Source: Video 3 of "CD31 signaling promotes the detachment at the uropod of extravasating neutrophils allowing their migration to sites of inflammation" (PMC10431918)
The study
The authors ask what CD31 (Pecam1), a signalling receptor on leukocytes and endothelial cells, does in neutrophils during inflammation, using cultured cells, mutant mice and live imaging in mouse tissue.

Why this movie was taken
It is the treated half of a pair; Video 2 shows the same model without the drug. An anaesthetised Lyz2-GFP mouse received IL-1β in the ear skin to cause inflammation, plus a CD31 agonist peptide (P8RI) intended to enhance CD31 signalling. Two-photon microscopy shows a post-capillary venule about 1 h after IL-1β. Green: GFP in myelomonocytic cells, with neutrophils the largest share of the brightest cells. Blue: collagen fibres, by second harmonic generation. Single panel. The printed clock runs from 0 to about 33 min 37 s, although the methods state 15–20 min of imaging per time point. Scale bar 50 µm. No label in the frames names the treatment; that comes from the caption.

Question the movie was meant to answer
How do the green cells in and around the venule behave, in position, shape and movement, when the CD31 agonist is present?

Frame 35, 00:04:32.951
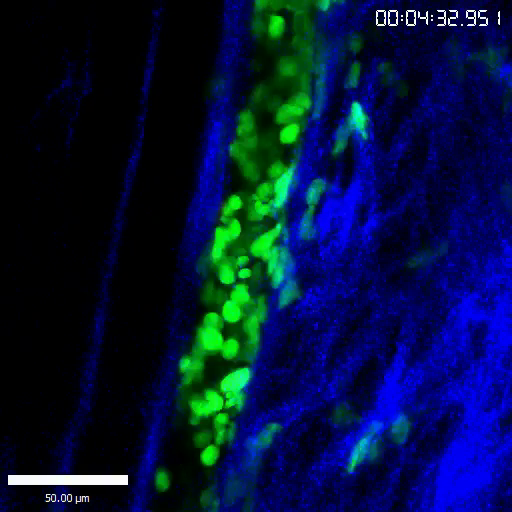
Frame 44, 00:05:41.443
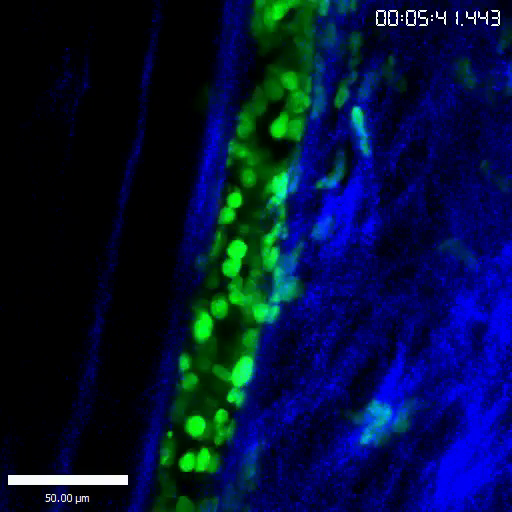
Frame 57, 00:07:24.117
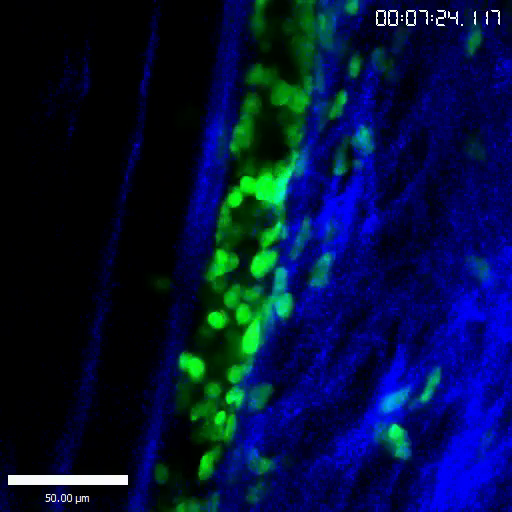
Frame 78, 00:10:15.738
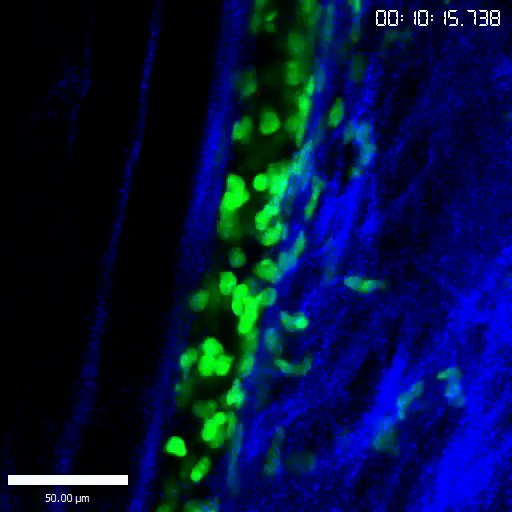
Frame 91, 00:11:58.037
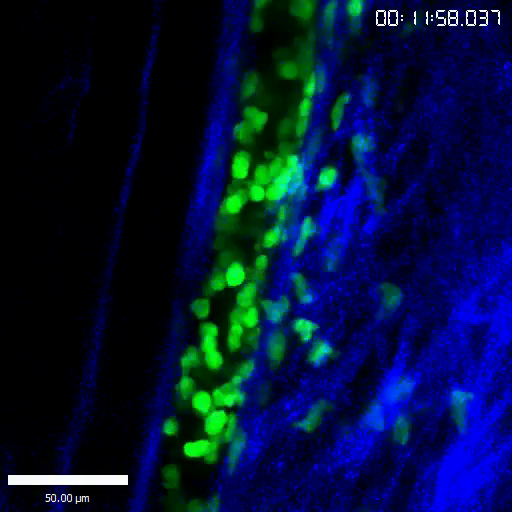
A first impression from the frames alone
Crossing-like cells reappear at one wall segment throughout the movie. Bodies bulging over the collagen border recur here: the wedge at 04:32-06:15, the bright wall cell from 15:57, the outward wedge from 21:05, and a late broadening cell near 33:37. Different cells using the same few micrometres would fit an exit hotspot, as described elsewhere near perivascular mast cells or pericyte gaps. No complete lumen-to-dermis passage was followed, and one long-resident outside cell could explain part of the recurrence.

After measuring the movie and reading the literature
White blood cells exit along a broad stretch
In one inflamed skin vessel, six of nine clearly seen white-cell exits fall within a 35-micrometre stretch of wall but no more than two within any 10 micrometres, so the repeated sightings do not show a single shared exit point, while a broadly favoured stretch stays possible.

Neutrophils leaving a venule cross the endothelium, linger in the wall, then breach its outer layer. The first reader saw bulging cells recur at one stretch and suggested an exit hotspot. The decisive tests, depth imaging and staining for wall layers, pericytes and mast cells, cannot be done on this movie, so cause is untested.

I aligned the 60 distinct time points and straightened the wall. The bulges are real and more than one cell is involved. The first wedge is free in the dermis by 6.9 min. A different cell lies in the wall from about 16 min, moves 20-25 µm along it, squeezes through a thin neck at 27.4-28.5 min and is the late free cell. So two of the sightings are one cell, and one is not.

They do not share a few micrometres. The 15:57 wall cell lies about 49 µm away from the second wedge. There two bodies moved from the luminal side into the wall, at about 14 and 28 min; 0 of 2 left at that point. The first later stretched along the wall and its fate is unresolved: a cell exits close to where its upper part arrives. My earlier wording, that these cells never leave, was too strong.

Of nine clear exits, six fall within 35 µm but no more than two within any 10 µm. At 10 and 21 µm there is no excess (p=0.99, 0.24). Corrected for trying three windows, the clear set still gives p=0.035, which speaks against pure chance. It becomes 0.39 with four doubtful exits and 0.096 on the better-lit wall alone. An automatic bridging measure ranged from 0.009 to 0.83 with its settings, and automatic linking missed clear exits. A point used by four cells would have been found in 98% of simulations, one used by three in 39%. A point hotspot is thus not shown and unlikely; a broad favoured stretch remains possible (about 25%).

None of three other movies can test it. The paper's Fig 4 shows exiting cells and detachment speed, with no map of exit positions; Figs 1, 5, Fig 4 supplement 1 and the response image do not either. Separate entry and exit hotspots with crawling between are published (PMC6456621), as are favoured venule segments (PMC3448630). What is left is only the drug-treated setting, in one vessel.

Most likely: ordinary multi-step exit along a crowded wall (about 65%).

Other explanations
(1) Broad favoured segment of about 35-40 µm at site A: about 25%. For: 6 of 9 exits, corrected p=0.035, 0.026 without s=95. Against: 0.39 with doubtful events, 0.096 on the better-lit wall only, 0.055 at 38 µm weighted for luminal cells; unblinded counting, and the site had been pointed out beforehand.
(2) Point exit used by at least 4 cells: about 4%. At most 2 clear exits in 10 µm; 98% power. A point used by 3 cells, the published criterion, is not firmly excluded by power (39%), but 3 were not seen within 10 µm.
(3) One long-lived perivascular cell: true for the 21:05 wedge and the late outer cell at (308,262), false for the first wedge, which left at 6.9 min. Explains 2 sightings, not all.
(4) Depth overlap, drift or bleed: drift and bleed are small. Depth overlap cannot be excluded for single crossings, especially site B.
(5) Shared entry point at site B: two bodies at s about 165 at about 14 and 28 min. n=2, picked after the fact, no label for the endothelium, lumen-side identity uncertain.

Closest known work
Nearest: PMC6456621 (Hyun 2019, opened in passages). Two-photon LysM-GFP imaging, largely in cremaster: entry at hotspot I, crawling in the wall for over 20 min, exit at hotspot II, close or distant; a hotspot needs at least 3 consecutive cells; 1-2 per 100 µm. Same: wall crawling with entry and exit apart. Differs: inflamed ear with CD31 agonist, no vessel stain, and no 3 clear exits within 10 µm here. Left as new: only the setting, in one vessel, with no untreated comparison.
PMC9672103 (opened in passages): mast-cell-linked hotspots, about 2 per 300 µm. No such label here.
PMC3448630 (opened in passages): exit occurs preferentially in some venule segments, and IL-1β widens pericyte gaps. Closest to the broad-segment rival.
PMC9715433 (opened in passages): lymphocyte hotspots in lymph-node venules.
PMC8437435 (not opened, abstract opening only): junctional protrusions as hotspots.

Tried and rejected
Automated linking in wall coordinates (18 settings): missed clear exits, so its null result carries little weight. Bridging index: swings with settings (p 0.009-0.83). Local-maximum following: jumps to lumen cells for the first wedge and for the second after k48; those stages were read from montages. Second cell type from cyan colour: rejected. Collagen gap at site A: SHG there is about 83-122 units against 60-128 elsewhere, no clear gap. My earlier statement that two wall cells never leave: withdrawn, since the fate of the 15:57 cell is unresolved.

